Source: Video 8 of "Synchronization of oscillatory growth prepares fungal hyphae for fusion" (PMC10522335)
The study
The authors film living hyphae of the nematode-trapping fungus Arthrobotrys flagrans, alone or near a possible fusion partner, follow fluorescently tagged proteins over time, and compare what they see with a mathematical model.

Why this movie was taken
It follows two tagged signalling proteins together while two hyphae are close to each other. Green is GFP-tagged SofT, a protein needed for hyphal fusion that can be recruited to the plasma membrane. Magenta is mCherry-tagged MakB, a MAP kinase that can be recruited to nuclei. The paper calls the left hypha's end the left tip (T1) and the other the right hypha (T2). It does not identify the small bright spots outside the hyphae. Hyphae grew on thin low-nutrient agar with 1 µM CaCl2 and were filmed by confocal microscopy (63× oil objective). There is one merged panel; a caption card stands beside it at the start. The printed clock runs from 00:00 to 58:12, apparently minutes:seconds. The frame interval is not stated. Scale bar 5 µm.

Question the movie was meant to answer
Where and when do the SofT and MakB signals change in each of two nearby hyphae, and how are the changes related within and between them?

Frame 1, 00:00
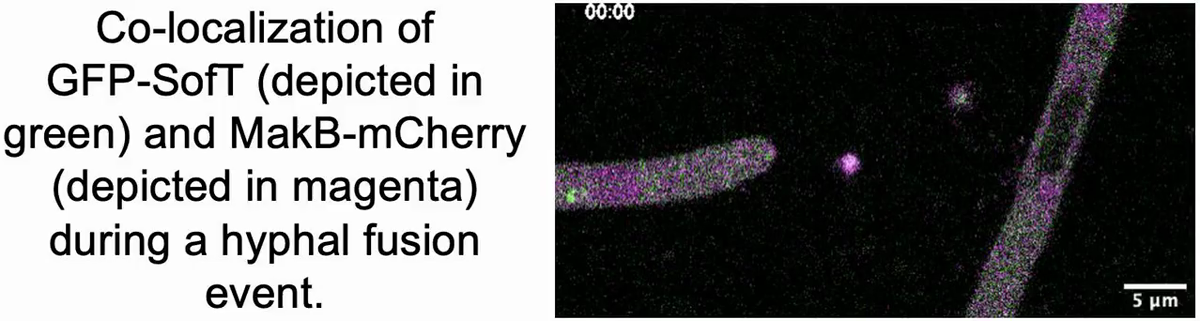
Two hyphae of *Arthrobotrys flagrans* lie about 20 µm apart, and neither shows a polarised SofT or MakB response at this moment. Hyphae grow at their apices, where secretory vesicles deliver membrane and wall material, and fusing with a neighbour turns separate filaments into a network that shares cytoplasm and nuclei. In *Neurospora*, the SofT relative SO and the MakB relative MAK-2 are recruited to facing tips in alternation, as if the partners took turns sending and receiving a signal (PMC4238974), and active MAK-2 also enters nuclei (PMC13075794). Following both proteins in both hyphae tests whether such a dialogue happens here, and how MakB's nuclear recruitment relates to it. Distance alone does not show that either hypha senses the other.

The left hypha (T1) points its rounded apex at the flank of the right one (T2). Both proteins are spread through the cytoplasm, with no SofT cap at T1's apex and no SofT patch on T2's facing membrane. MakB is mildly enriched in a broad region behind T1's tip and in patches along T2, probably nuclei, although no nuclear marker confirms this. The dark oval within T2 is probably a vacuole excluding both proteins. One compact SofT spot lies far back in T1, away from the apex; its identity is unclear, as is that of the spots between the hyphae.

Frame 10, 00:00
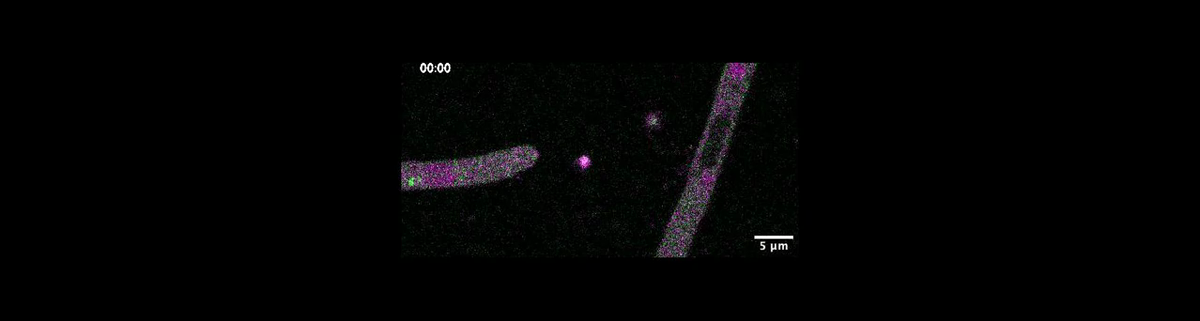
Neither hypha has advanced in its behaviour. The clock still reads 00:00 and the two hyphae are unchanged, only displayed smaller, so this is the same moment and not a pause in growth or signalling. SofT and MakB remain spread through the cytoplasm of both hyphae, with no SofT at T1's apex or on T2's facing membrane, and MakB keeps the same mild enrichments behind T1's tip and along T2. This remains the baseline for judging later recruitment; evidence that one hypha senses the other would need a response such as lasting SofT recruitment or reorientation of growth toward the partner.

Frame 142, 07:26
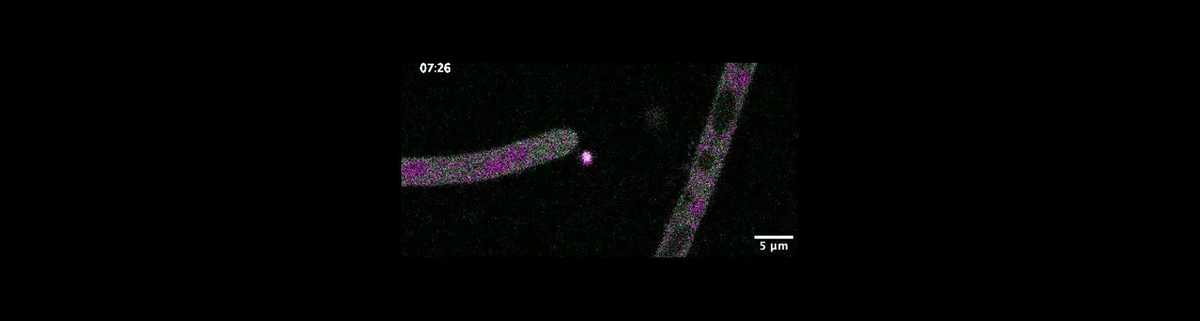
T1 grows steadily by tip extension while its signalling proteins already pulse. Its apex advances about 5 µm in 7.4 minutes (roughly 0.7 µm/min), closing the gap to T2's flank to about 15 µm on its original course. SofT brightens along the membrane of the apex and its flanks near 1:45, 4:05 and 7:00, then returns to the cytoplasm within about a minute, so there is no lasting cap, but the flashes are a rhythm of about 2.5 minutes and not noise. T2's facing membrane shows no comparable patch.

MakB in the patches behind T1's tip brightens at the same times and dims in between, most clearly at 4:05. The external spot does not follow this rhythm, so a shifting focus is an unlikely cause; probably MakB enters nuclei as SofT reaches the membrane. A lone hypha filmed in the same study pulses both proteins together in a similar way, so this rhythm need not mean that T1 senses T2.

The MakB patches also travel forward with growth, as nuclei drawn by motors and cytoplasmic flow would. T1's compact SofT spot is lost from view after about four minutes. T2's vacuoles change shape and its MakB patches shift, with no response matched to T1.

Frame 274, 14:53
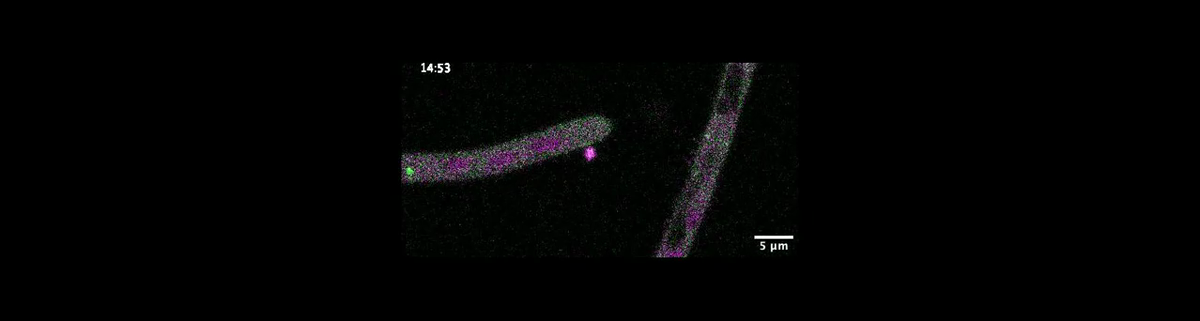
T1 continues ordinary tip growth with the same internal rhythm. Its apex advances at about 0.6 µm/min and narrows the gap to T2's flank to roughly 11–12 µm, holding its slightly oblique course, so there is still no sign of homing. SofT lines the apical membrane briefly near 9:20, 11:50 and 14:05 and is cytoplasmic between, about every 2.5 minutes. No patch persists on T2's facing membrane.

MakB in T1's patches rises with each SofT flash, near 9:15, 11:45 and 14:15. Membrane SofT and probable nuclear MakB therefore move in phase within one hypha, unlike the opposed phases of SO and MAK-2 at a *Neurospora* tip; the two readings differ, because here MakB is followed at nuclei. T2 has no clear rhythm of its own yet, and none matched to T1.

T1's MakB patches keep pace with the apex. The broad leading patch resolves into two, with another following, probably a file of nuclei spreading apart or coming into focus; division is not shown. The compact SofT spot reappears intermittently far back in T1, so its earlier loss need not mean disassembly. T2's vacuoles rearrange while one MakB patch stays nearly in place.

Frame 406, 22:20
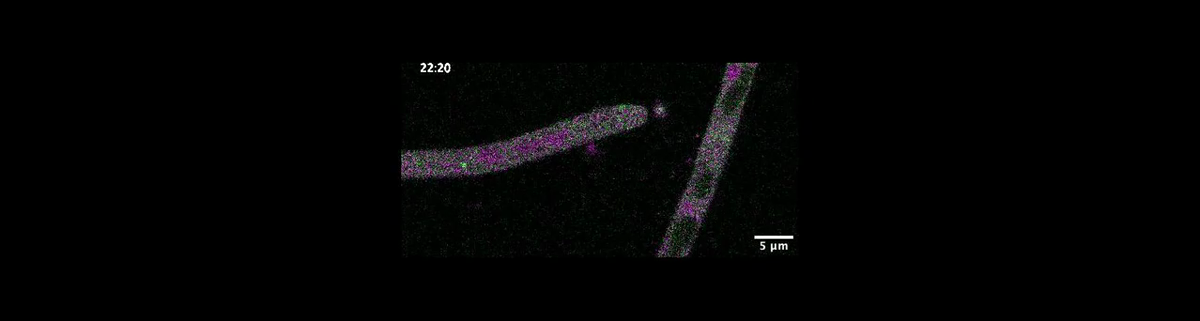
T1 continues ordinary tip growth, extending about 5 µm (0.6 µm/min) and narrowing the gap to T2 to roughly 8 µm. Its apex levels off slightly toward T2, too small a bend to call homing. The leading MakB patch no longer keeps pace and falls farther behind the tip, so these probable nuclei do not move in lockstep with growth. MakB in them still pulses weakly, near 16:40, 19:20 and 21:20, so T1's rhythm runs on. SofT flashes at the apex become faint after 16:40, but the tip also blurs, so the weakening may come from the tip leaving focus. SofT edges the tip again just after 21:06, when the focal plane jumps, bringing one external spot into view and dimming the other; the return fits the rhythm but its sharpness does not show stronger recruitment.

In T2, SofT gathers into a thin band across the hypha, clear by 17:22, fixed in place and weaker by 22:20. A band spanning the width suggests a septum rather than a patch facing T1; an SO-interacting fusion protein, EOP-1, also sits at septa in *Neurospora* (PMC13075794), but no wall marker confirms this.

T1's compact SofT spot jumps forward, then drifts slowly, arguing against a septum-bound structure.

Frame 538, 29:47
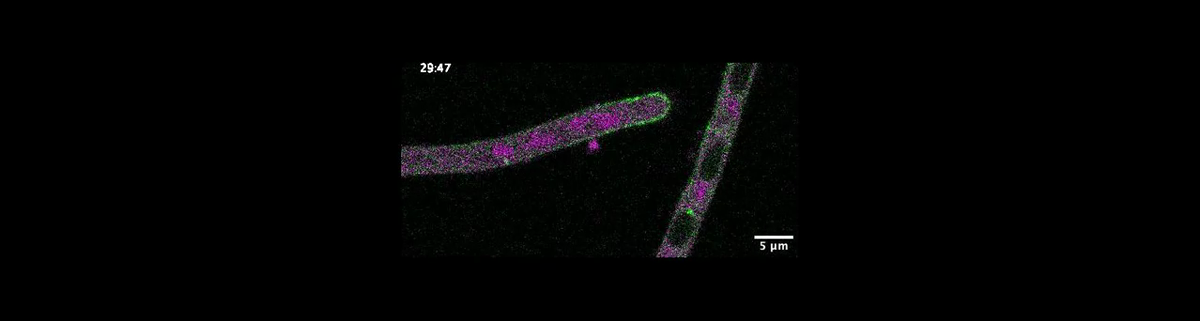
T1 and T2 begin to alternate while T1's growth slows sharply. T1's apex advances about 2 µm by 24:49, then less than 1 µm over the next five minutes, ending 5–6 µm from T2. Its SofT pulses grow stronger and leave more SofT on the membrane between them, until at 29:47 a nearly continuous rim covers the apex and several micrometres of both flanks. MakB in T1's probable nuclei now rises much more than before, at about 23:50, 26:00 and 27:55, and again by 29:47, each time with the SofT rim and about every 2 minutes.

T2 acquires the opposite beat. MakB in its probable nuclei is high near 24:55, 26:55 and 29:00, when T1's is low. SofT brightens T2's membrane and septum-like line near 26:45 and 28:45, on both sides of the hypha, so T2 does not yet mark the side facing T1. Because the nuclei of one hypha brighten together as those of the other dim, a change of focus cannot produce this. It is the first sign that the two hyphae are coupled, probably by diffusible signals.

Slowing could reflect a shift from rapid extension to signalling, but T1 also reached the small external spot just beforehand. A compact SofT spot appears beside a MakB patch at a T2 vacuole's edge, away from T1's nearest approach.

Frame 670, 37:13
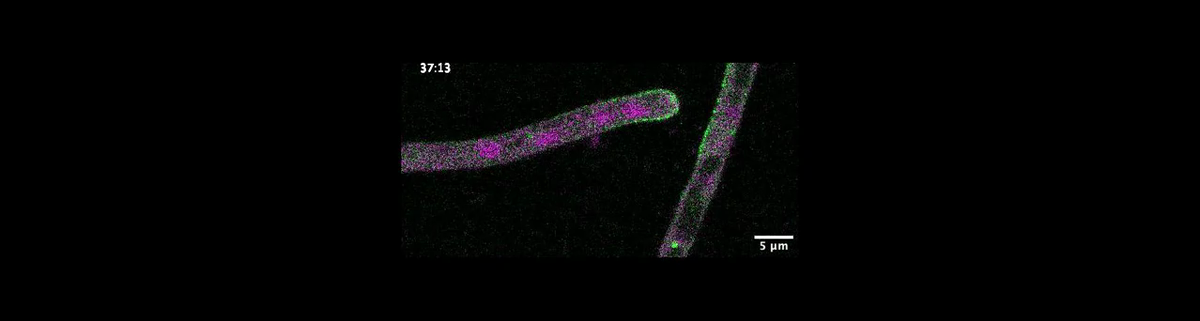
T2 now polarises its response toward T1. SofT pulses on its T1-facing membrane, patchily near 32:00 and 33:55, clearly near 35:55, and as a bright, uneven band by 37:13. The far side is much weaker, so focus alone is a poor explanation. This fits T2 sensing T1, about 4–5 µm away, although the band is broad, not a focused spot opposite the tip.

The alternation holds, with a period near 1.9 minutes. T1's nuclear MakB and flank SofT peak together near 31:10, 33:20, 35:10 and 37:10; T2's MakB peaks near 32:00, 34:05 and 36:05, with SofT on its facing membrane and septum-like line. At 37:13 T2's MakB is low although its SofT band has begun to rise, so SofT leads MakB within T2's pulse.

T1 keeps some SofT on its apical membrane throughout, while its tip almost stops: it creeps only about 0.5 µm in seven minutes (under 0.1 µm/min), apart from an apparent step at 30:20, when the focal plane jumps. The MakB and SofT signal at the extreme apex from then on appears in that single step, so it is more likely the external spot T1 had run into than a new complex. T2's compact SofT spot drifts away from T1's tip, suggesting a mobile body separate from the membrane response.

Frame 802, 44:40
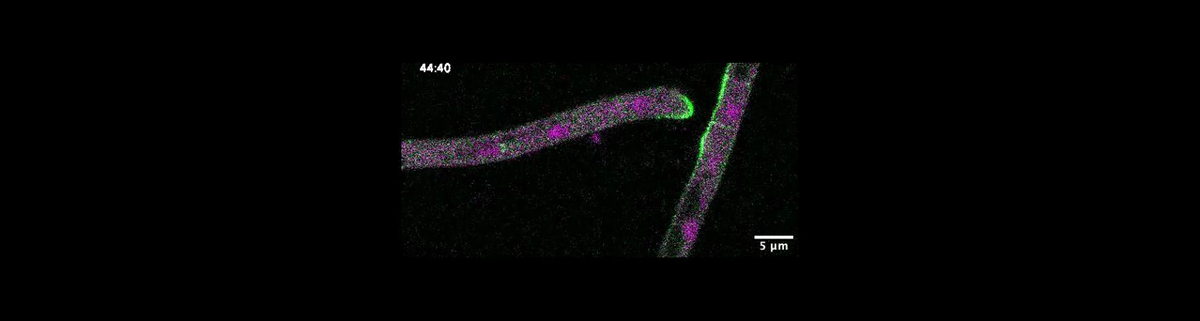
T1 is now homing: its creeping apex speeds up again (about 2 µm, 0.25–0.3 µm/min) and bends toward the stretch of T2 around its septum-like line, leaving a gap of 2–3 µm. SofT forms a bright cap on the side into which the tip bends, suggesting that the signalling site and the growth site coincide. T2 may be starting to answer in shape, as the flank under its lower SofT band bulges by about 0.4 µm.

The partners keep strict turns, now about every 1.7–1.8 minutes. MakB in T1's probable nuclei peaks near 37:10, 39:00, 40:50, 42:35 and 44:05, each time with SofT spread around the tip and back along both flanks. In T2, MakB peaks near 38:00, 39:55, 41:30, 43:20 and 44:55, with SofT filling the facing membrane on both sides of the line some 20 seconds earlier.

T1's apical cap can also be bright during T2's turn, as at 39:42 and 44:40, but then SofT is confined to the very tip and T1's flanks and nuclei are low. Membrane SofT can thus look shared at one instant although the hyphae pulse in opposition. T2's line brightens in T2's turns, in step with its nuclei, so this is part of the pulse and not focus.

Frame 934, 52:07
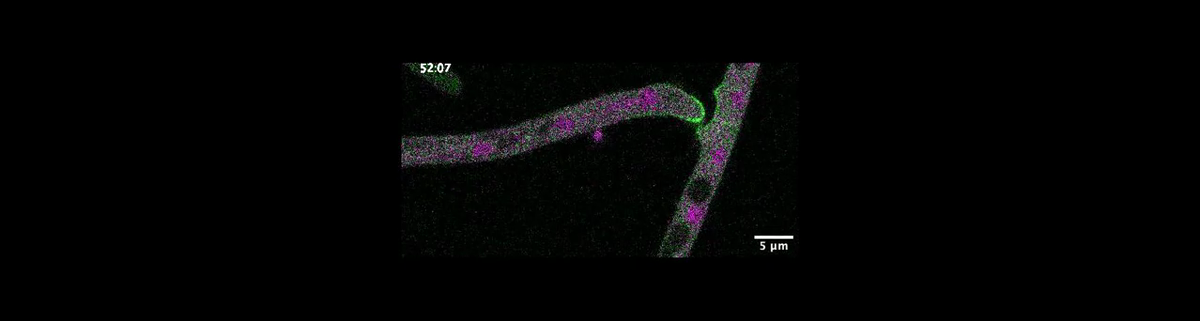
T2 stops being a passive target and grows toward T1. Where its lower SofT band lay, the flank stands out by about 0.6 µm at 46:01 and becomes a short, SofT-lined peg of more than 1 µm by 49:38. T1 bends sharply and creeps on (about 1.7 µm) toward it, and by 52:07 the two appear to touch. This is mutual homing, probably with SofT marking sites of local secretion and wall building. No wall opening is visible, so this is not yet fusion. A second, smaller SofT-lined bulge forms across the septum-like line, suggesting that both T2 compartments respond.

The turn-taking continues at about 1.7 minutes per cycle. T1's probable nuclear MakB peaks near 45:35, 47:30, 49:20 and 50:55, with SofT on its tip and flanks. T2's MakB peaks near 46:35, 48:25, 49:55 and 51:45, each just after SofT on its peg and second bulge (46:20, 48:00, 49:50, 51:30). Each hypha thus moves SofT to its membrane and MakB to its nuclei nearly together, while its partner is low. T1's extreme apex keeps SofT through part of T2's turn, so its cap alone gives a blurred picture of T1's rhythm.

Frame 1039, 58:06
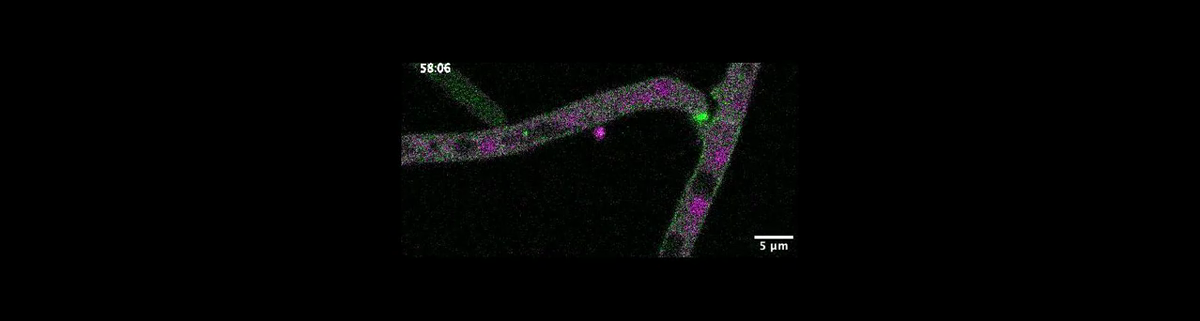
T1 and T2's peg move from approach to sustained contact, and SofT becomes concentrated where they meet. At 53:08 it lights the apposed membranes of both hyphae. SofT on T2's second bulge and elsewhere on its facing side then fades, with only weak pulses after about 54:00, leaving a compact, bright SofT spot at the junction by 58:06. This suggests that signalling is being narrowed to one contact zone, where SofT may help prepare the walls for opening. No opening or passage of a nucleus is visible, and cytoplasmic mixing could not be seen because both hyphae carry the same markers.

Contact does not end the turn-taking. MakB in T1's probable nuclei peaks near 52:35, 54:15, 55:50 and 57:25, with SofT along T1's flanks, whereas T2's MakB peaks near 53:30, 55:00 and 56:35, about 1.6 minutes apart in each. Opposed beats across the junction would be hard to keep up through a wide opening, so the two cytoplasms are probably still separate. No MakB collects visibly at the junction.

A third hypha extends quickly (about 1.2 µm/min) to T1's flank without a SofT cap, so close proximity alone has not triggered visible recruitment there. It shows little MakB signal, so it may be out of focus or express less of the marker.

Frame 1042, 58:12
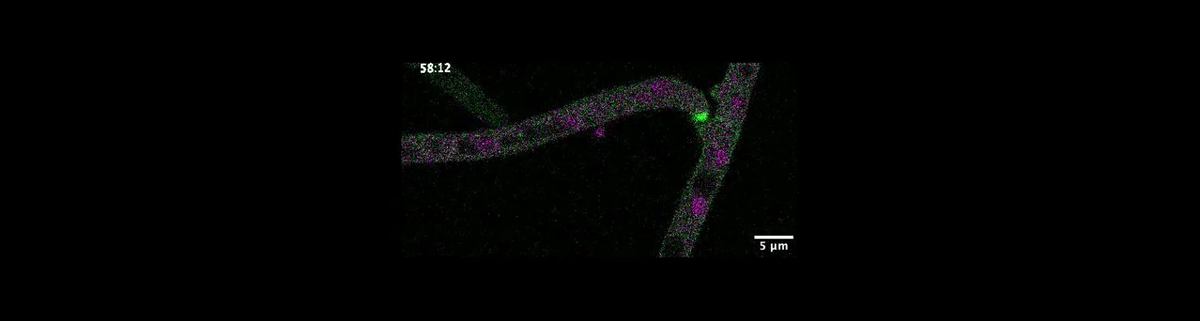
The two hyphae stay in contact as the movie ends, and six seconds bring no real change in the system. SofT remains a compact, bright spot where T1's tip meets T2's peg, so it is held at the contact site while membrane SofT elsewhere is weak. The spot could belong to T1, T2 or both, because the apposed membranes are not resolved here.

SofT and MakB both look about 40% dimmer along T1, and the spot outside it dims too, in this one step; such a sudden, shared fall points to focus or display and not to a signalling switch. MakB still does not gather at the junction. No wall opening or nuclear passage is visible. In another fusion event filmed in the study, a bright SofT bar at the contact lasts several minutes and is gone once the two hyphae look continuous, so this movie probably stops before that stage. It documents mutual attraction and contact with concentrated SofT, but leaves completed fusion unproven.

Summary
Two *Arthrobotrys flagrans* hyphae pass from independent growth to coupled pulsing, mutual attraction and contact. Until about 22:20, T1 extends at 0.6–0.7 µm/min on a largely unchanged course, while SofT flashes on its apical membrane and MakB rises in patches that are probably nuclei, together and about every 2.5 minutes; a lone hypha in the same study does likewise. From about 24:00 T1 slows sharply, its pulses strengthen, and T2 pulses in opposition. SofT coats T1's whole tip by 29:47 and T2's T1-facing membrane from 32:00, clearly by 36:00, with the gap at 4–5 µm. T1 nearly stops, then speeds up and bends toward T2 by 44:40; T2 raises a SofT-lined peg by 49:38. They appear to touch at 52:07, and by 58:06 SofT is a compact, bright spot at the junction. SofT therefore coincides with sites of directed growth, where it may help organise signalling and secretion. The caption calls this a fusion event, but no wall opening or nuclear passage is visible.

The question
The movie answers this well. Where SofT changes is clear: T1's tip, T2's facing flank, T1's bending side and T2's peg, then the junction. Within each hypha, membrane SofT and probable nuclear MakB rise nearly together, SofT leading by some 20 seconds in T2. Between hyphae they alternate: from about 24:00 to the end, MakB in T1's patches is high when T2's is low, through more than fifteen cycles whose period shortens from about 2 to 1.6 minutes. Focus cannot explain opposite changes in two hyphae in one field. T1's extreme apex is the exception: it stays bright during part of T2's turn, so single moments such as 39:42 and 44:40 look like shared peaks. The alternation agrees with the antiphase coupling reported for this fungus (PMC13075794). What carries the signal is not shown, and a nuclear marker is missing.

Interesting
1. The rhythm exists in T1 before coupling and becomes faster, not slower, once the hyphae alternate (2.5 to 1.6 minutes), although oscillations are reported to slow on detecting a partner (PMC13075794). Temperature, light exposure or stronger coupling could speed it. I am confident of the periods in this one pair, not of the cause. Many pairs filmed at several light doses would test this.

2. T2 responds on both sides of a septum-like SofT line that itself brightens in T2's turns, with a larger peg and a smaller bulge whose SofT fades after contact. Neighbouring compartments may both sense T1 until one site wins. I am confident of two outgrowths, less so of the septum or competition. A wall dye would identify the septum; ablating the peg should let the bulge persist.

3. A third hypha reaches T1's flank at about 1.2 µm/min without a visible SofT cap. T1 may already be committed, or the newcomer may lack competence or simply be passing. Confidence is low, because it is dim, shows little MakB and may be out of focus. Z-stacks of many such encounters, with and without an engaged partner, would test this.

4. Compact SofT spots occur inside both hyphae, away from the contact; T1's jumps and drifts, and T2's moves away from T1's tip. They could be transport carriers, storage bodies or aggregates. Their mobility is fairly clear, their identity unknown. Endosome markers, microtubule disruption and photobleaching would distinguish these.

